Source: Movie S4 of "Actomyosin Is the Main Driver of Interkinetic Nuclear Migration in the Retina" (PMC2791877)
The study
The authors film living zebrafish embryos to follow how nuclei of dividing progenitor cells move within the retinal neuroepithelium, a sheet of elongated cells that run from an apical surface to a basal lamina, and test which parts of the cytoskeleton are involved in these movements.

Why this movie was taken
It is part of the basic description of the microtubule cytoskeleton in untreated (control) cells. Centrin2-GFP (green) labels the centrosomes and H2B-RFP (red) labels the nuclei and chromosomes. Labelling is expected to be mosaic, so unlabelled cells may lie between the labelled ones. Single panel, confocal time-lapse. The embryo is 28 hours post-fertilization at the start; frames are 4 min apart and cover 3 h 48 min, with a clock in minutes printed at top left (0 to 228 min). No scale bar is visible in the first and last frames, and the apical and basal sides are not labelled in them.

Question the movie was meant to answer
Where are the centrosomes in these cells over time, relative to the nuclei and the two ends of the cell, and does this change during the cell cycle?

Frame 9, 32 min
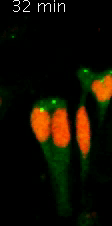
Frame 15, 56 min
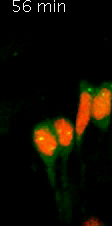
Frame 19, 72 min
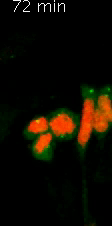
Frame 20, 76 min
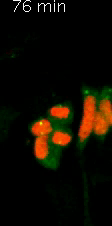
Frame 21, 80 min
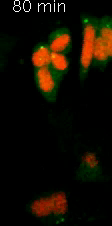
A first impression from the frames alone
A retinal spindle turns into the apicobasal axis before anaphase, and its neighbour also divides steeply. Frames: the right cell's two Centrin2-GFP spots lie laterally at 52-56 min, diagonally at 64 min, and above and below a broad chromatin bar at 68 min. The H2B-RFP bars then separate apicobasally at 76 min with a spot on each outer side. The left cell also divides steeply at 72 min. The isolated cell does the reverse, turning from steep to nearly planar by 148 min. Established: divisions in vertebrate neuroepithelia, including early zebrafish retina, are mostly near the epithelial plane, so two adjacent steep divisions are unusual. Inference: either a cue or crowding aligned both spindles apicobasally, or the local apical surface is tilted here, since the pair's apical ends lie deeper than their neighbours'.

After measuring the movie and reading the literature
Two neighbouring retinal cells divide steeply, not flat
In one movie of a living fish embryo's young retina, two touching progenitor cells out of four dividing cells split at a steep angle to the outer surface, as seen in a flat image, although divisions here are described as side by side.

The test that matters most, the 3D angle of each spindle to the local apical surface, cannot be run on this single-panel movie. What follows is projected orientation in one embryo.

Retinal progenitors round up at the apical surface to divide, and the zebrafish retina is described as dividing in the plane of that surface. Here 2 of 4 scorable mitoses, in two touching cells, end steep. In the right cell the centrosomes lie almost vertically above one another at 68, 72 and 76 min (87, 98, 88 degrees) and the chromatin bars separate vertically. The left cell's poles lie at 125 and then 114 degrees as it enters anaphase at 72 min. The other two mitoses end at 23 and 40 degrees.

Image vertical is the wrong reference. The apical surface rises to the right, both in the line through interphase centrosomes (17-41 degrees) and in the line drawn on Figure 2D. Against it, the left cell divides almost perpendicularly (74-86 degrees off-plane), the right obliquely to steeply (48-68), the others nearly in plane (0-20). So tilt within the image does not make the pair planar, though the right cell's margin over 45 degrees is small.

The 'turn' is not supported as written. The side-by-side spots at 52-56 min are 9-15 px apart over a smooth nucleus: prophase separation, not a spindle. Once a plate is visible, the right spindle swings about 34 degrees in one frame, and not towards the surface normal. The other three cells also swing.

Depth remains open. The right cell's anaphase pole distance equals the isolated cell's (36 px), which argues against foreshortening; the left cell's is shorter (27 px, early anaphase), so the check passes in 1 of 2. I give 55% that both are truly steep, 75% that at least one is.

Other movies count against generality: of four opened, two gave one scorable division each, both side by side. In S1 the planar daughters later stack, so stacking alone proves nothing.

The paper prints these cells in Figure 2D and says each daughter's centrosome returns apically, without comment on axis. I could not trace individual spots to daughters to check that for the steep pair. The nearest opened paper says there are no apicobasal divisions in the differentiating zebrafish retina (PMC1636330); another says the vast majority are parallel (PMC4852496). What is left is a possible exception in two cells. Cause is untested; crowding or chance is enough.

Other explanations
1. Out-of-plane slope of the apical surface, so that a planar spindle projects as vertical. For: the pair's apices lie deeper than their neighbours', the eye cup is curved, no z data. Against: the right spindle is not foreshortened and long apical-to-basal processes lie in the image. About 25%.
2. Borderline oblique divisions: one axis, most likely the right, is really below 45 degrees from the surface. About 15%.
3. In-image tilt makes both planar: rejected (tangent 17-41 degrees; axes 87-125). Under 3%.
4. Planar daughters sliding after anaphase. S1 shows planar sisters stacking within about half an hour. Against here: bars and poles are already stacked at anaphase. About 5%.
5. Mis-paired spots: the right cell's bars agree with its spots; possible for the left at f16-17.
6. Co-orienting cue versus chance or crowding: not separable with one pair. The two may be sisters (inference).

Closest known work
Nearest opened: PMC1636330 (Zolessi 2006), which states there are no apicobasal divisions in the differentiating zebrafish retina and that ganglion cells come from planar divisions. Same tissue; differs in stage and possibly lineage (here 28 hpf progenitors). What is left as new: two apparent exceptions in one embryo, in projection. It cites Das 2003 and Geldmacher-Voss 2003 (title: a 90-degree rotation of the mitotic spindle changes the orientation of mitoses of zebrafish neuroepithelial cells); neither was opened, so the rotation precedent is known from its title only and may already cover the spindle movement.
PMC4852496 (opened): the vast majority of CMZ divisions, as in embryonic retina per Das 2003, are parallel to the apical surface; 'vast majority' already allows exceptions.
PMC7679139 (opened by search words) and PMC3485567: nothing on division orientation found.
PMC3814721 (opened by search words): only mouse cleavage-plane changes mentioned.
PMC3332010 (abstract only): dynamic spindles within the plane in epiboly epithelium.
PMC12179144 (abstract only): spindle angle and rotation in neural progenitors of organoids and iPSCs.

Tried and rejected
In-image tilt as full explanation. A 90-degree spindle rotation: early lateral spots are prophase centrosomes. Turn into the apicobasal axis: not shown against the tilted surface. Post-division stacking as evidence: S1's planar sisters stack later. My earlier reading that all four daughters' centrosomes are back at the apex is withdrawn: at f30 four spots lie along the apices and a fifth over the left upper nucleus, but at f32-40 usually three are apical and one stays over that nucleus, and no spot was traced to its daughter. Red-channel segmentation merged touching nuclei in most frames, so plates before anaphase were judged by eye. The field is re-framed by about 65 px between f20 and f21, after the events. First contact-sheet script failed and was rerun.

